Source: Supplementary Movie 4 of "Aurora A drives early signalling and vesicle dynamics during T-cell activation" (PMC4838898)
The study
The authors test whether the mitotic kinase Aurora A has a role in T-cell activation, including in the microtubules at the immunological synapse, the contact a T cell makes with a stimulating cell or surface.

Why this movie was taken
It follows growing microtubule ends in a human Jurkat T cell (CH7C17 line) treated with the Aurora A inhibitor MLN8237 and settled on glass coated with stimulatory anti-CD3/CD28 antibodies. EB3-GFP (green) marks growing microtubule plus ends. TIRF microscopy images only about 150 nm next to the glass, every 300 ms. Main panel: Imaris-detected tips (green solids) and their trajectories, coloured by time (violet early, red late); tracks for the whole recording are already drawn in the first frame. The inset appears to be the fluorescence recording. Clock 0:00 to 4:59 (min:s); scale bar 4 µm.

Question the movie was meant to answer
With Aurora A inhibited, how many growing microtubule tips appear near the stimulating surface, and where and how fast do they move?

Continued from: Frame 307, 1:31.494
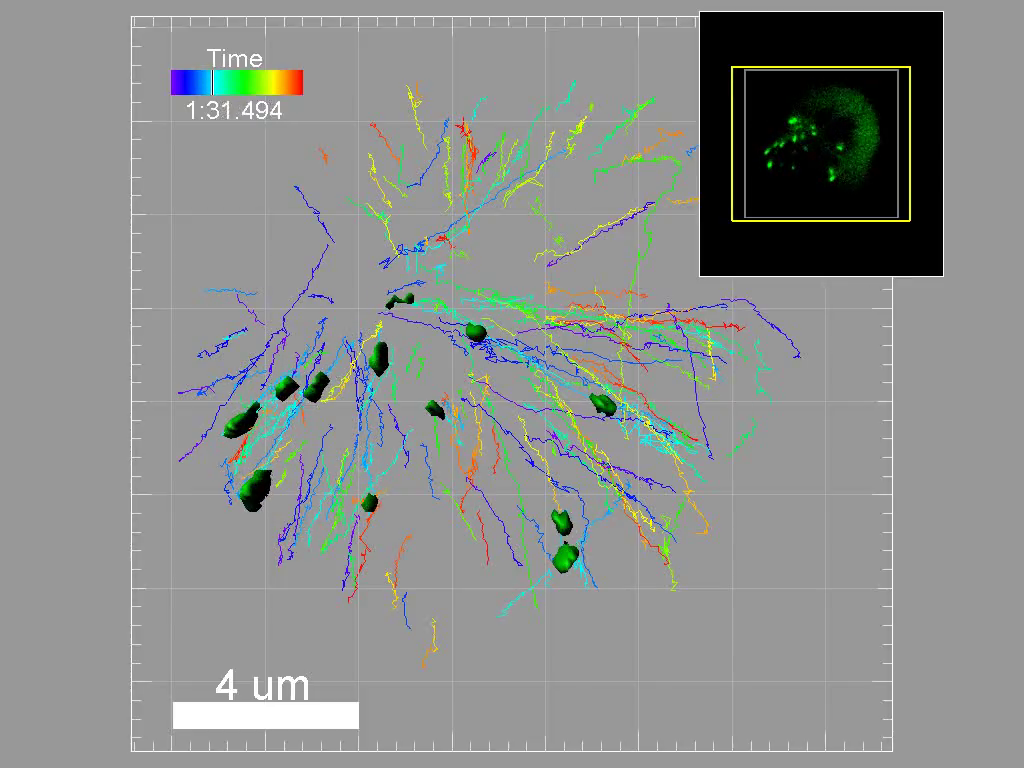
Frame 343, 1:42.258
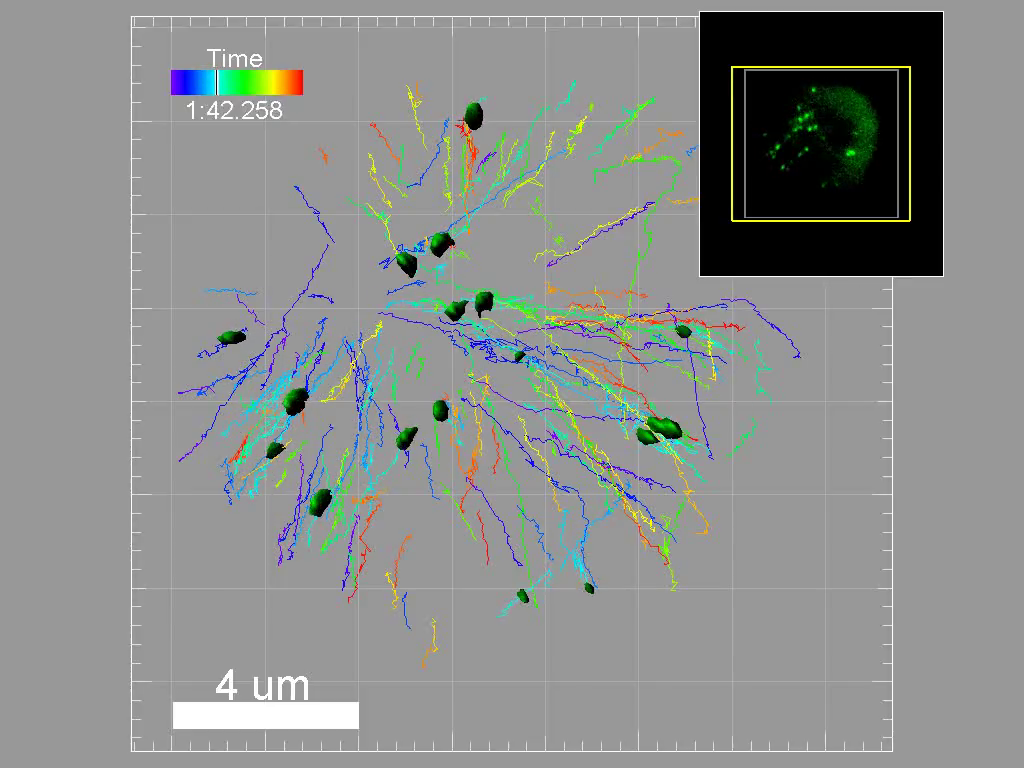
Growing ends are spreading back around the synapse: detections rise from 12 to about 16, dipping briefly to 12 at 1:38.7. The sector beyond the centre, empty at 1:31, regains three. Two lie beside the centre, consistent with organiser-linked outgrowth, whereas the third is first detected near the far margin at 1:40.5, favouring rescue or descent into the TIRF layer.

Opposite the diffuse EB3-GFP, two large comets at the margin shrink almost in place and are undetected by 1:38.7. An elongated inner one resolves into two before both drop out; a comet slightly ahead on the same path by 1:40 may be one of them recovering. Others soon occupy this sector, so its microtubules turn over quickly.

Two more ends diverge at the margin at about 0.1 µm/s and lose EB3 signal; by 1:42 one is almost gone, while the other still creeps outward, dim. An end on the diffuse side sustains 0.13 µm/s, while one between centre and margin stays put throughout, perhaps growing against resistance or nearly upright. Growth and recovery thus persist, presumably despite Aurora A inhibition.

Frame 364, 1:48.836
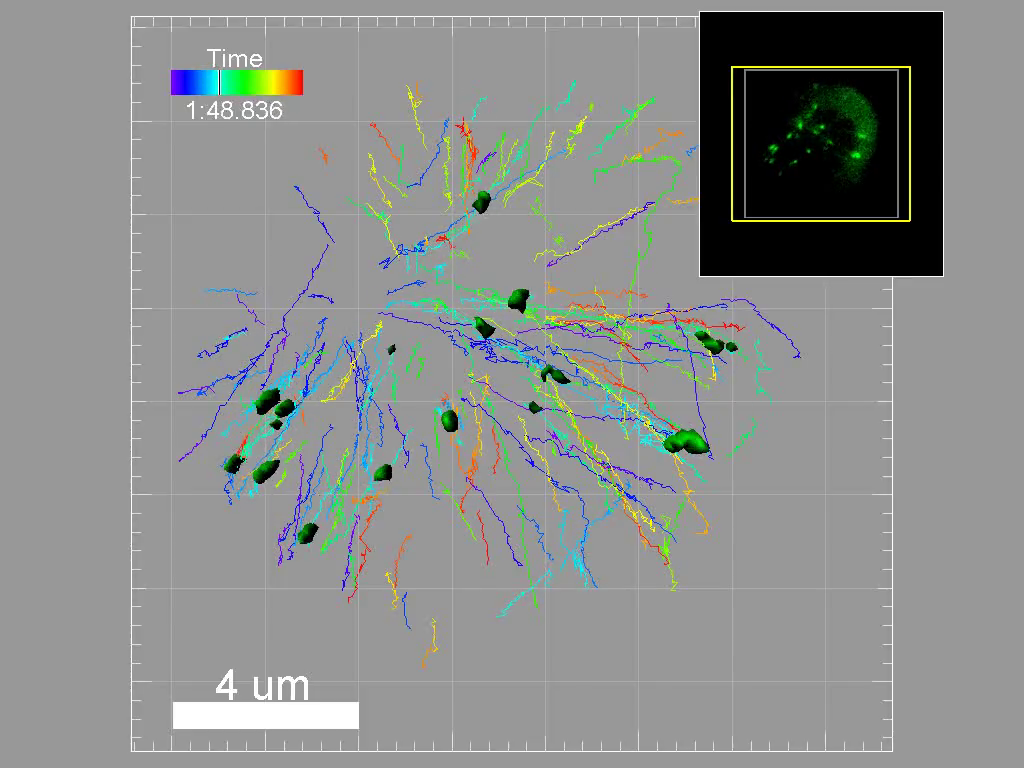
Microtubules keep growing toward both flanks of the synapse, with about 17 ends detected against 16, so the recovery is holding. Beyond the centre, one plus end advances at up to about 0.19 µm/s, while its neighbour barely moves and is lost by 1:47.6; an outer end there also fades. Shared position therefore does not impose a shared fate. On the diffuse EB3-GFP side, several ends advance together at about 0.1 µm/s or slightly faster.

Opposite that side, two large comets resolve into about five ends close to the margin. They were probably bundled or closely following microtubules that separated, so the local gain need not mean new nucleation. Another end nearby goes undetected for a few seconds and returns slightly ahead, averaging 0.11 µm/s, consistent with continued growth or a brief pause.

Of the two ends that had diverged at the margin, one is gone by 1:43 while the other continues at about 0.1 µm/s until 1:47.6, so its cap outlasts its partner's.

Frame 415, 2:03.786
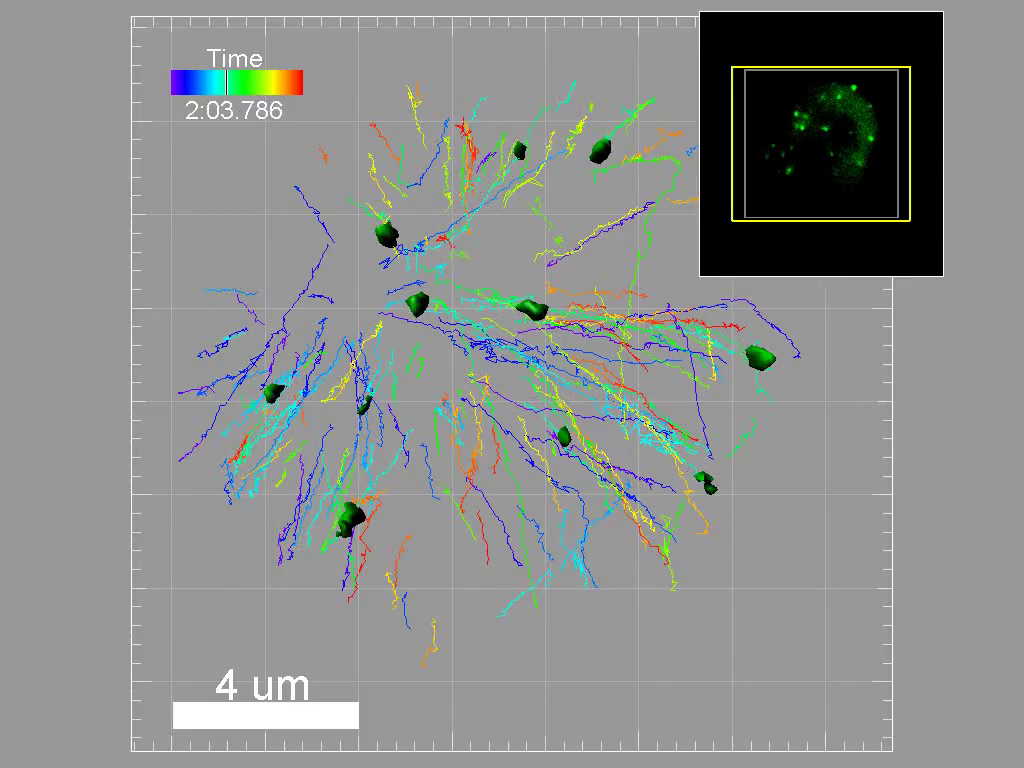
The growing array thins again, this time mostly by losing microtubules on one side of the synapse. Detected ends fall from about 17 to nine at 1:56 and recover only to about 11, more slowly than after the first dip. Opposite the diffuse EB3-GFP, the marginal cluster shrinks to a single end by 1:56. Its members had reached similar depth together, so clustered catastrophes or stalling near the edge would explain the loss; lifting from the TIRF layer remains possible.

The surviving growth is mostly slow but persistent: several ends advance for 10–15 s at only 0.08–0.11 µm/s. Beyond the centre, one runs at 0.17 µm/s, then disappears by 2:01 well short of the margin, while another reaches the edge, stalls and vanishes. Speed therefore does not predict survival.

A new comet stays beside the centre from 1:58, suggesting hesitant outgrowth from the organiser. A far-peripheral end, detected by 2:01, follows the margin, favouring rescue or re-entry. Whether this slowness reflects Aurora A inhibition requires the control.

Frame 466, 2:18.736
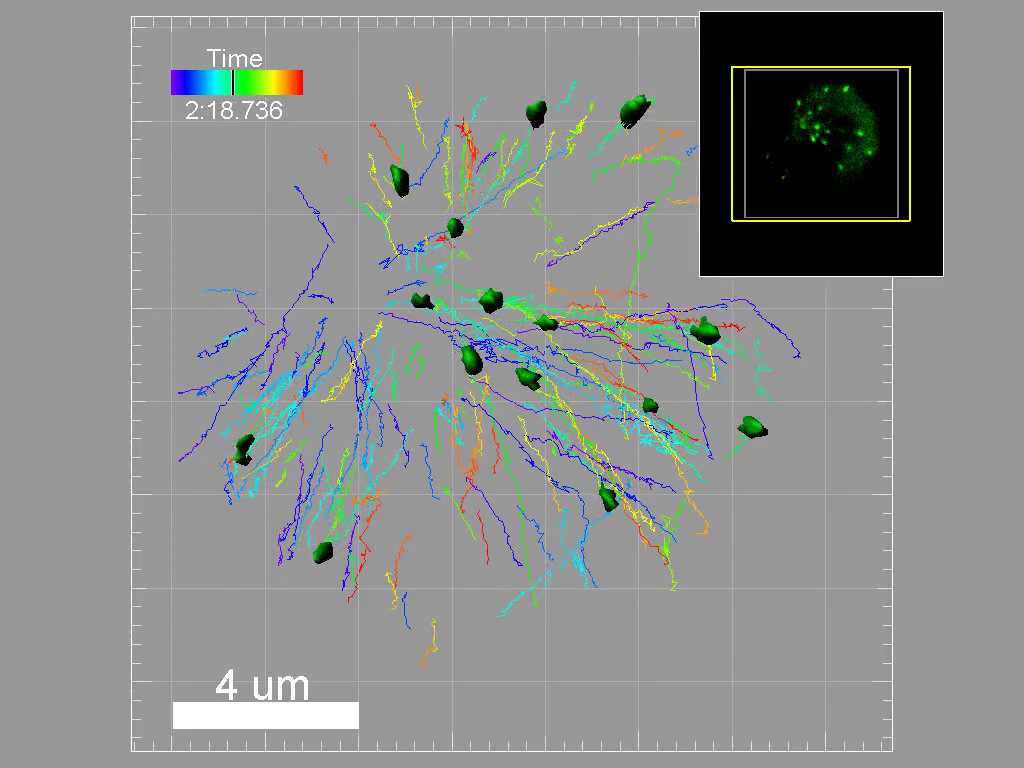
Growth under the synapse is being renewed from the centre outward, and the focus of the array is shifting toward the diffuse EB3-GFP side. Paths grown since about 1:38 point back to a focus roughly 1.5 µm nearer that side than paths from the first 50 s, while the outer edge of the diffuse crescent has hardly moved. The organiser, probably the centrosome, may therefore be moving within the contact, though a change in which microtubules reach the glass could look similar.

Detections fall to about eight at 2:06, then fluctuate up to 15. By 2:18 about six ends lie near the centre, favouring fresh outgrowth from the organiser. The comet held there since 1:58 starts to advance, at roughly 0.1–0.14 µm/s, and by 2:14 a second has separated from it, so its delay was apparently a pause rather than a failed outgrowth.

The recovery is lopsided: opposite the diffuse EB3-GFP only two ends remain, both creeping at 0.06–0.09 µm/s near the margin, and one new inner end there fades within about 5 s. On the diffuse side, one end stands still, then runs at about 0.2 µm/s. The margin-following end goes undetected from about 2:11 to 2:16 and reappears farther along the edge, consistent with continued slow growth. Fast growth thus remains possible, presumably with Aurora A inhibited.

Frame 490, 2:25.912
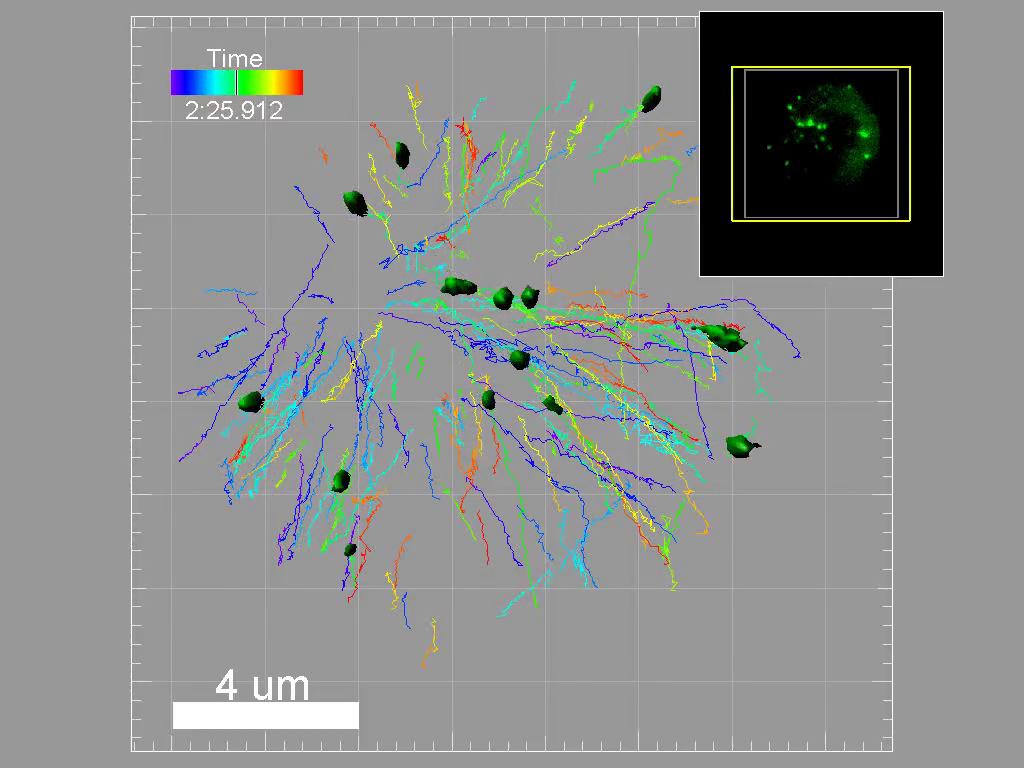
Growth near the synapse centre is outlasting growth at its margin, even as detected ends rise briefly to about 18, fall to 11 or 12 by 2:25 and finish at 14. On the diffuse EB3-GFP side, two outer ends vanish by 2:22, while inner ends advance at about 0.11–0.14 µm/s. The elongated comet beside the centre again resolves into two, and another end, first detected nearby at 2:20, moves outward, consistent with continued outgrowth from the organiser.

Opposite, both creeping ends are lost and three others appear. All are first seen well away from the centre, favouring rescue or descent into the TIRF layer. One advances at roughly 0.17 µm/s; another stays put for 6 s yet keeps its EB3, so growth may be meeting resistance.

Beyond the centre, one end accelerates from about 0.08 to over 0.2 µm/s, while its neighbour stalls, shrinks and disappears. The margin-following end again drops out and reappears ahead. Speed thus varies locally, presumably with Aurora A inhibited.

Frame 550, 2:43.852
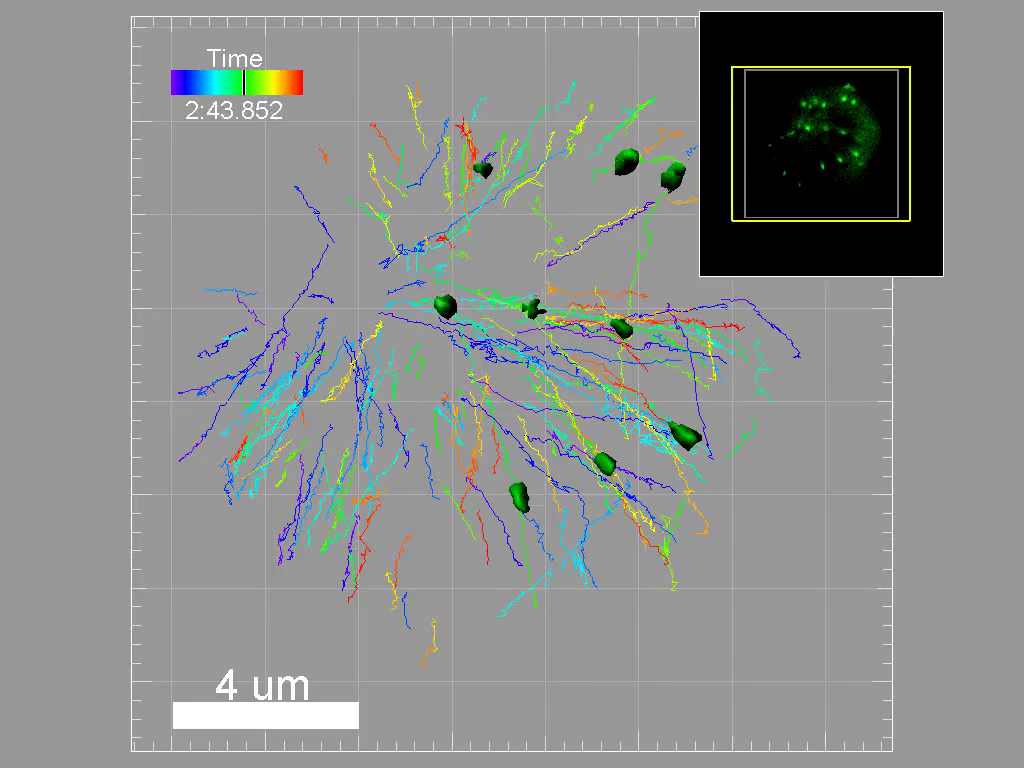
The synapse is losing growing microtubules from one whole half, while those on the diffuse EB3-GFP side keep polymerising. Opposite the diffuse signal, all three outer ends are lost, and two inner ends that appear by 2:29.5 creep briefly and vanish, leaving none detected there by 2:37.9. The inset still shows a few dim comets in that half, so its growth is weakened or shifted deeper in the TIRF layer rather than abolished. The loss continues the array's shift toward the diffuse side.

The drawn total, which falls from 14 to five or six around 2:38 and recovers to nine, exaggerates the decline. Two bright comets at the far margin beyond the centre and several beside the centre stay visible in the inset without being drawn.

On the surviving side, an inner end runs about 2 µm at a steady 0.12 µm/s, and another speeds up from roughly 0.06 to 0.15 µm/s, so the loss is not a cell-wide slowing. A new end beside the centre by 2:41.5 suggests continued organiser outgrowth. At the margin, the boundary-following end finally shrinks and disappears, while another hardly advances for about 14 s, going undetected once, probably growing against resistance. Whether this asymmetry reflects Aurora A inhibition needs the control.

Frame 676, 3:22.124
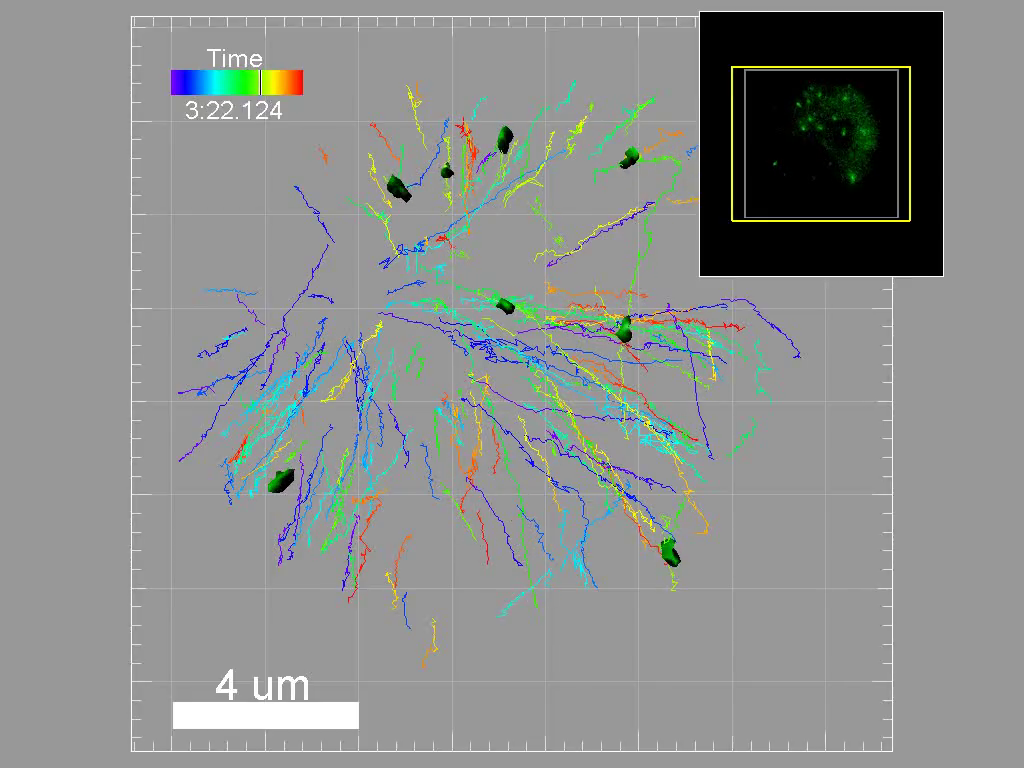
Microtubule growth recovers after the lopsided loss, but mostly on the diffuse side and beyond the centre. Between 8 and 13 ends are usually detected, with a brief rise to about 16 near 3:01 and eight at 3:22; the inset shows more comets than are drawn around 2:45–2:55. The half opposite the diffuse signal stays poor. It regains about three ends, so its loss was not absolute, but growth there is weak: one creeps at about 0.04 µm/s for 19 s, while two others manage roughly 0.08–0.11 µm/s before vanishing. A shifted organiser would leave this half farther from the source of new microtubules. Fading EB3-GFP, probably bleaching, could also hide weaker ends.

Elsewhere, an outer end accelerates to about 0.2 µm/s before disappearing at the margin. One microtubule apparently curves from the far flank across the radial paths, covering about 3.4 µm in 38 s; its end slows from 0.17 to below 0.1 µm/s, suggesting guidance by the cortex or neighbouring filaments. Near another margin, an end reappears about 0.7 µm behind the last position and advances again, consistent with shrinkage and rescue or a second microtubule on that path. By 3:22, half the detected ends lie beyond the centre.

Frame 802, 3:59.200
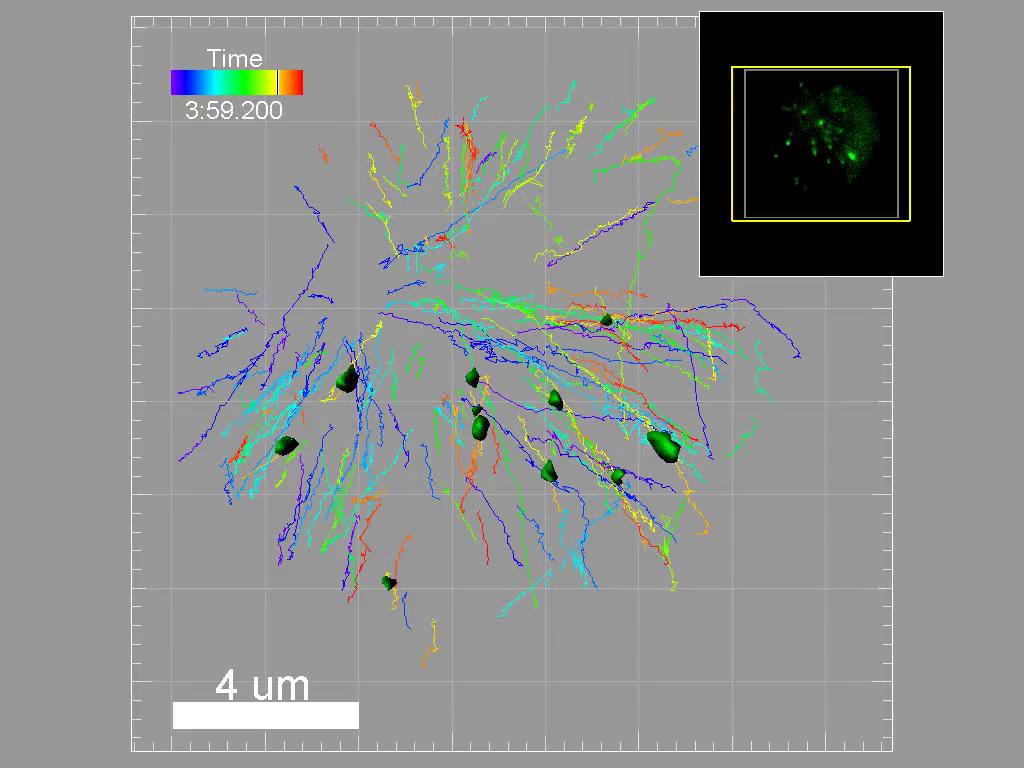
Growth under the synapse first refills, then leaves the sector beyond the centre. Detections rise from six to eight just after 3:22 to 12–15 at 3:28–3:36, with four or five ends still beyond the centre, then settle at 9–11. Several ends there go undetected between 3:47 and 3:53, including one beside the centre, and two more by 3:59, while ends appear on the opposite flank. The inset still shows faint comets beyond the centre, so weakened growth or lifting from the TIRF layer could contribute.

Paths grown since 3:22 converge about 2.5 µm nearer the diffuse EB3-GFP side than those of the first 50 s, so the organiser has probably moved across the contact rather than merely favouring one side.

Some losses follow slowing. On the diffuse side, one end drops from roughly 0.18 to 0.08 µm/s near the margin before vanishing, as expected if resistance there erodes its cap. Meanwhile, an end emerges beside the original centre by 3:47 and heads into the weakened half at about 0.14 µm/s, then slows, consistent with continued outgrowth despite presumed inhibition.

Beyond the centre, another end retraces a path used minutes earlier, suggesting a lasting route or a regrowing microtubule.

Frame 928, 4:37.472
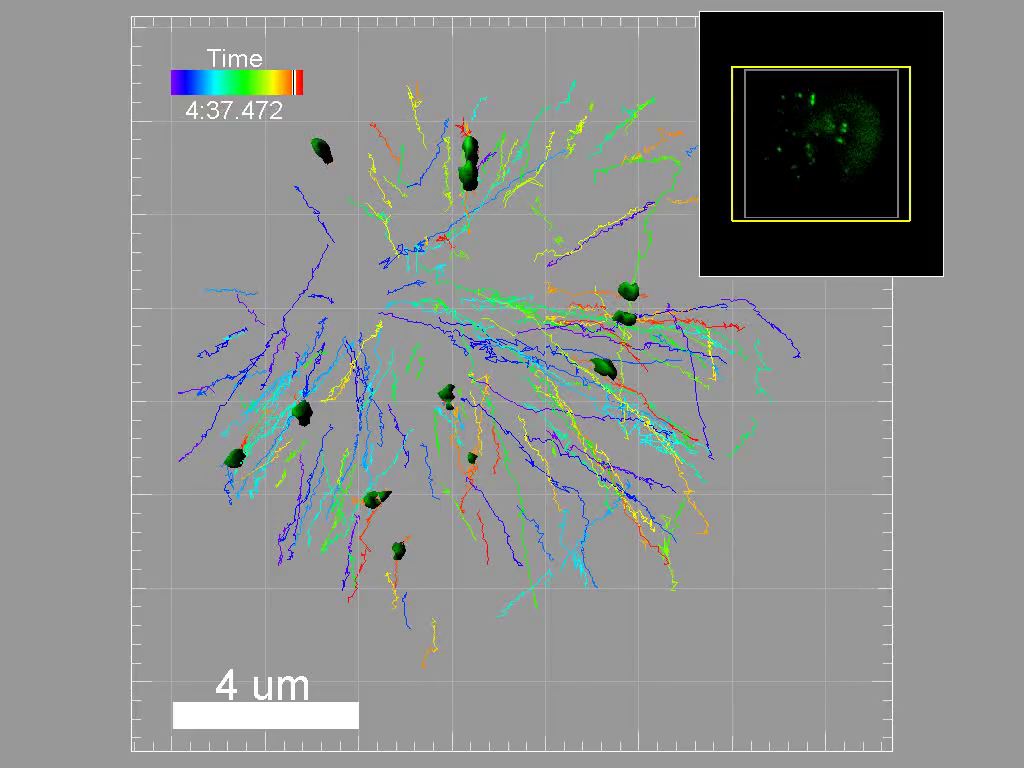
Growth under the synapse swings through two dips and returns beyond the centre, while the outer ends on the diffuse EB3-GFP side are lost. Detections rise to about 16 at 4:02, fall to five or six around 4:15, recover to about 11 at 4:20, fall again to about five at 4:30 and finish at 11. On the diffuse side, two ends run to the margin at 0.11–0.14 µm/s and vanish by 4:18; two neighbours disappear farther in, so the edge alone cannot explain the losses. As EB3-GFP is now dimmer overall, some ends may slip below detection.

Beyond the centre, several ends follow nearly the same path. One reappears closer in by 4:24 and advances at about 0.13 µm/s, joined by another at 4:37. This suggests a lasting route, perhaps along a bundle, or repeated rescue of one microtubule.

Opposite the diffuse signal, one end hardly moves for 19 s and its EB3 signal flickers on and off in place, as if it repeatedly stalls and resumes against resistance. Another end, on the diffuse side, drops out and reappears ahead, averaging 0.11 µm/s before slowing. Recovery thus still works late in the recording, presumably with Aurora A inhibited.

